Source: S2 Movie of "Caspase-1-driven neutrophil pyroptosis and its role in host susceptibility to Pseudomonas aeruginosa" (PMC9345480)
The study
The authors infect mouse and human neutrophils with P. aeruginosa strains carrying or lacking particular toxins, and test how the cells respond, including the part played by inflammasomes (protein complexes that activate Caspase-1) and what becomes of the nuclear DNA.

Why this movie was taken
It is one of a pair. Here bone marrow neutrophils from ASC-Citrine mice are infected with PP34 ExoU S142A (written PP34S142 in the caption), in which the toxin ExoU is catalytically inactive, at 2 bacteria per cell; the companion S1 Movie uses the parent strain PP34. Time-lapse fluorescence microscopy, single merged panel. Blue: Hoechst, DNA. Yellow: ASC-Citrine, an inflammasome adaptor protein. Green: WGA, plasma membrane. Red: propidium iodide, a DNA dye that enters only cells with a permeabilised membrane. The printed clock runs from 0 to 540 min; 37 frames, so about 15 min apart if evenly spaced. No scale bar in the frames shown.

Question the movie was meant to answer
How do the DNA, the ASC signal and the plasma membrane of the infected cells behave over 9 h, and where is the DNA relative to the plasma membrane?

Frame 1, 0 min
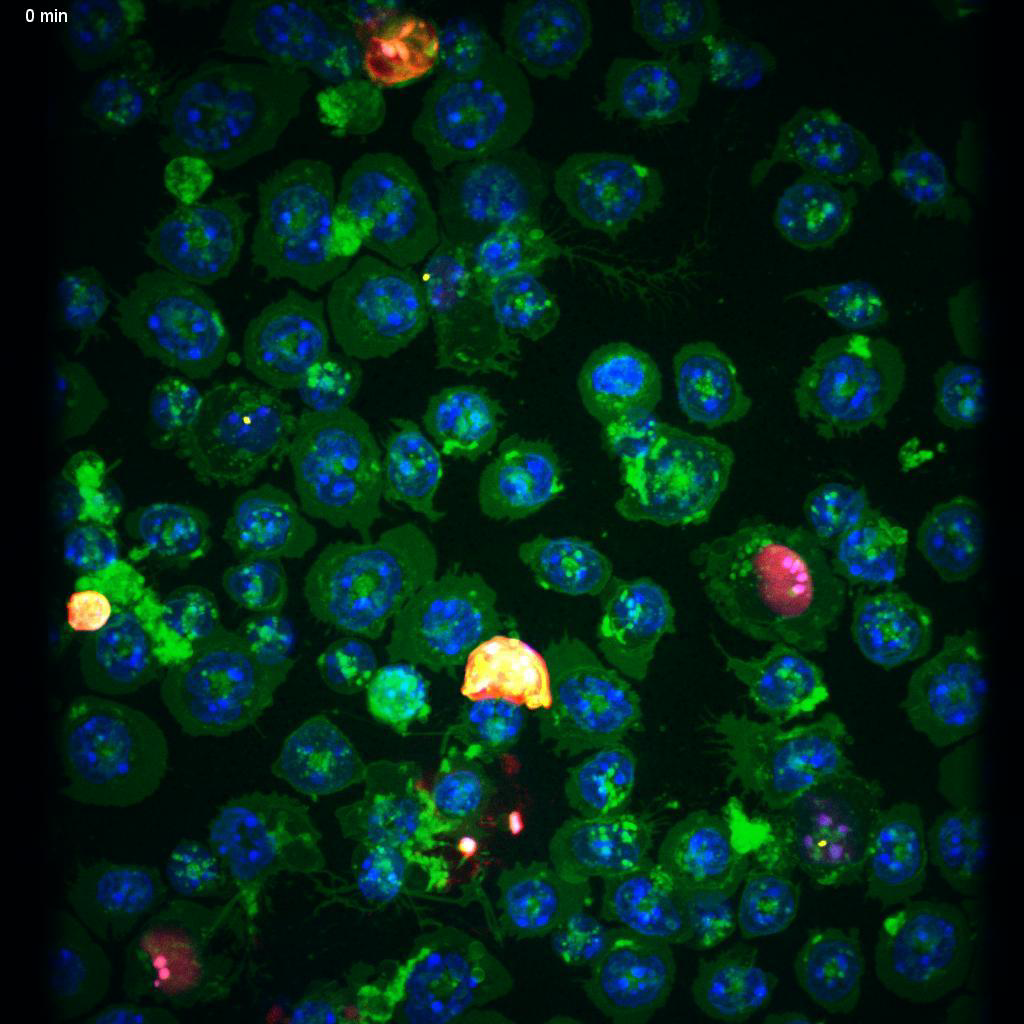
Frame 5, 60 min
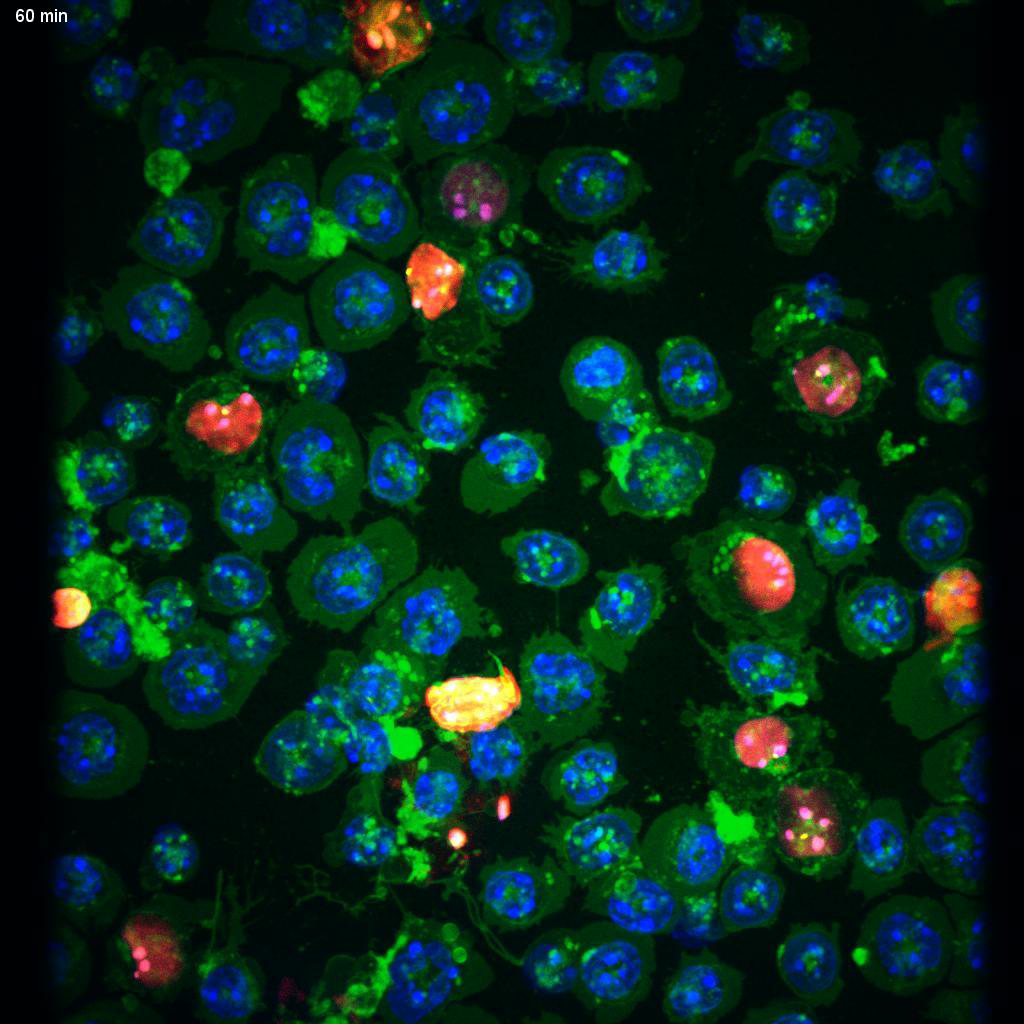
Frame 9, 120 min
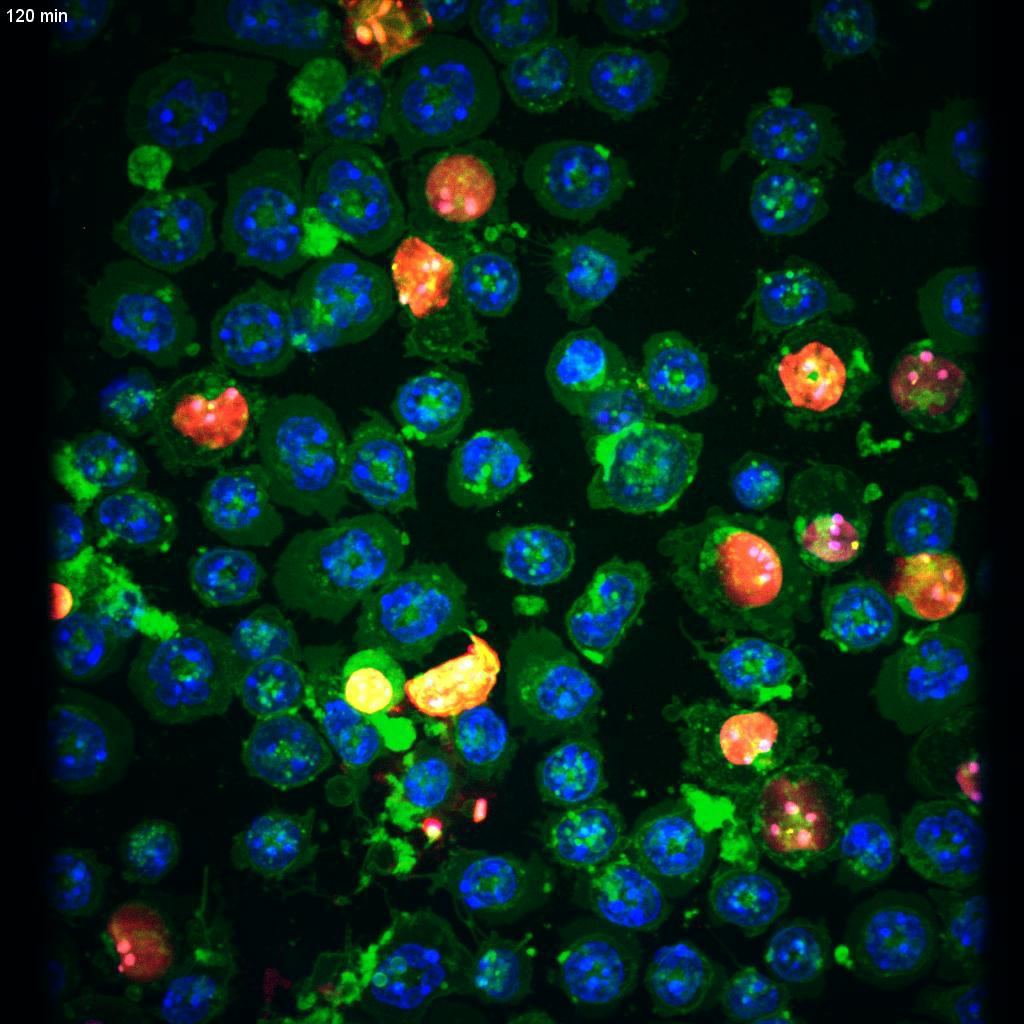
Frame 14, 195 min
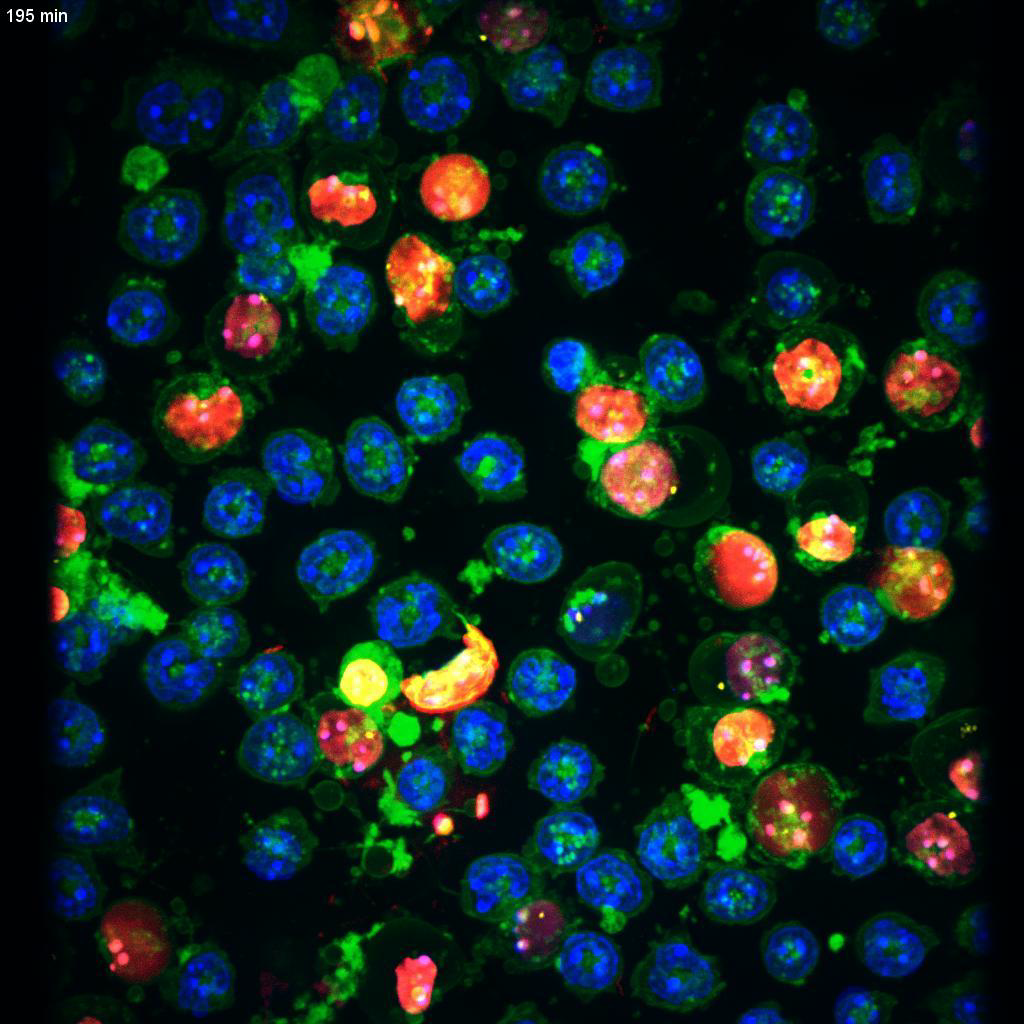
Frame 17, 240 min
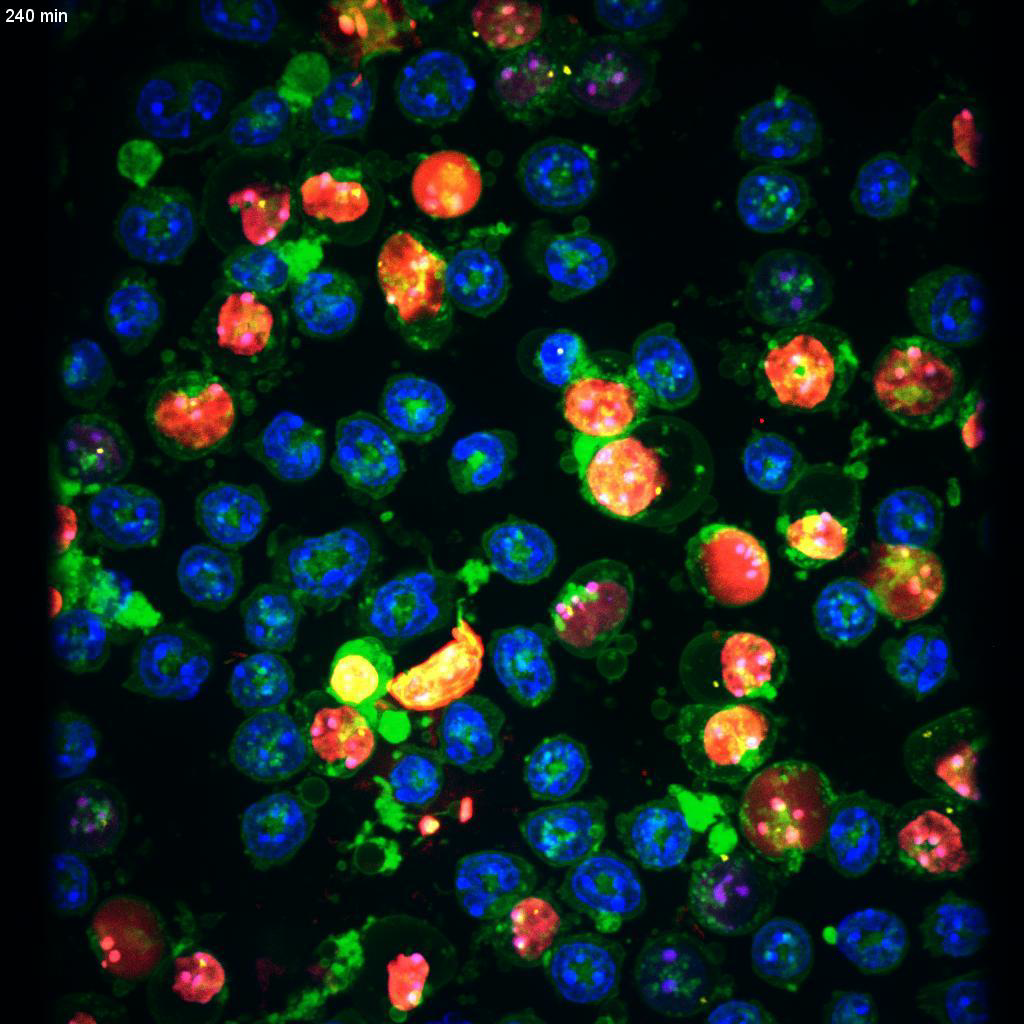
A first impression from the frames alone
The clearest balloon and DNA-filling event occurs in an unusually large, pale-nucleated cell that may not be a typical neutrophil. At 0 min this cell is much larger than its neighbours, with a pale, broad nucleus, wide spread cytoplasm and many WGA-positive puncta, and a smaller nucleus lies against or over it. It shows a speck by 150 min, balloons by 180 min, and its DNA fills the bubble by about 420 min. The lower-right corpse with expanded DNA is also large and rounded. Inference: chromatin expansion may depend on cell type or maturity, for example a macrophage, monocyte or immature precursor, so it should not be assumed to be the usual neutrophil response.

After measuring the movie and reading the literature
Biggest, palest cell swells most; cause untested
One unusually large, pale-nucleated cell does balloon and fill itself with DNA more than the others, but starting size did not predict DNA spreading in 35 dying cells, and no label in the movie shows what kind of cell it is.

Untested first: no lineage or maturity label is in this movie, so what the striking cell is cannot be settled here.

Neutrophils dying by pyroptosis in this experiment are reported to unpack their DNA yet keep it inside the plasma membrane. The first reader noticed that the most dramatic case is a large, pale-nucleated cell. That is correct. Of 76 PI-negative objects its nucleus and footprint each exceed 98.7%, and its Hoechst is among the faintest while total Hoechst is ordinary. A speck appears at 150 min, the nucleus contracts by a third, PI enters by 165 min and a balloon is clear at 180 min. DNA then advances for hours into a bubble of nearly constant radius and almost fills it by 420-465 min. Its final DNA area is first of 35 tracked deaths.

The reader's caution is partly right: 25 of 35 cells do not exceed 1.3 times their pre-death nuclear area, so expansion on this scale is not usual in this movie (24 of 41 exceed it in S1). But size is not the explanation. Starting nuclear area does not predict fold expansion in S2 (rho -0.13 and 0.06), and in S1 it is null or negative; 5 of the 10 strong expanders started below median size. Larger nuclei do end with more DNA area in S2 (0.41), as expected from a larger start.

Chromatin paleness is mixed. Paler nuclei expanded more from onset here (-0.46, p 0.005), and at a fixed 2 h lag this survives adjustment (-0.39, p 0.021). Against it, the adjusted final/onset value is -0.31 (p 0.075), the pre-death ratio is null, and S1 fold expansion is null or, adjusted, reversed. Paler cells fill more of their footprint in both movies (-0.50; -0.32), by a fixed threshold that misjudges dim nuclei. In S1, nuclei with shallower holes expanded more against pre-death area but not post-onset area. No correction was made for many tests.

The target has a narrow central hole with WGA-bright material, and cells were Ly6G-selected to >95%. A less mature neutrophil is my inference; a macrophage or monocyte remains possible.

Fig 3C shows other cells of this movie, including another large round nucleus beside more ordinary cells that also decondense. The paper, where read, does not split by size or maturity; S4 Fig was not opened. The nearest maturity literature opened concerns NET release, reported weak in immature cells. What remains new is a caution about showcase cells, and an unproven paleness link.

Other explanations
(1) Chromatin openness or maturity really sets expansion: about 20%. For: the paleness links above and visually smooth filling in #37, #70, #16 and #74. Against: no size link in 0 of 2 movies; S1 fold expansion null; #70 ranks only 10th of 35 from onset and 33rd at fixed lag; Hoechst brightness depends on illumination and focus. Maturity itself unmeasured.
(2) Contaminating macrophage or monocyte: about 15%. For: large, flat, pale round nucleus, many WGA puncta; >95% purity allows a few in about 100 cells. Against: central hole, puncta in most neighbours, Ly6G positive selection. Untested by marker.
(3) Two cells or nuclei summed: about 5%. Against: the small nucleus stays separate with its own PI onset.
(4) Bubble collapse, saturation or drift: about 5%. Against: stable outer radius from frame 20 with an advancing DNA front.

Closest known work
Nearest: PMC9345480 (source, opened): same death, filling and retention of DNA; left as new here is only a per-cell comparison with starting size and Hoechst paleness, mostly null or mixed.
PMC5820386 (opened): review of neutrophil age and NETs; immature cells, with less condensed chromatin, release NETs weakly or not at all. Same maturity question, but about NET release and opposite in direction to the reader's idea.
PMC11984736 (opened): mouse bone marrow neutrophils with P. aeruginosa, DNA expansion into the cytosol and incomplete NETs; no maturity split in passages read.
PMC8129206 (abstract only): bone-marrow neutrophils form a maturation continuum.

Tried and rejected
First tracking gave expansions up to 4x; a montage showed split nuclei, so only stable tracks were kept (35 of 57 in S2, 41 of 60 in S1; crowded cells under-represented). In that unfiltered set pre-death area correlated negatively with expansion (-0.36), partly from the same split errors. The fixed-threshold paleness result (-0.72) fell to -0.46 with a per-cell threshold. Hole index: null in S2 (0.24, p 0.17 pre-death; -0.10 post-onset), but in S1 nuclei with shallower holes expanded more relative to pre-death area (0.50, p 0.001), not relative to post-onset (-0.12); this one leans towards the reader's idea. Final absolute DNA area does rise with starting nuclear area in S2 (0.41, p 0.014; without #37 and #70 0.31, p 0.083), not in S1 (0.20, p 0.21). Many correlations were tried without multiple-test correction. Bubble collapse was rejected by circle fits. A check failed on syntax, rerun as a check. Already permeable or blurred at frame 1, so not testable: #16, #52, #74, #92.

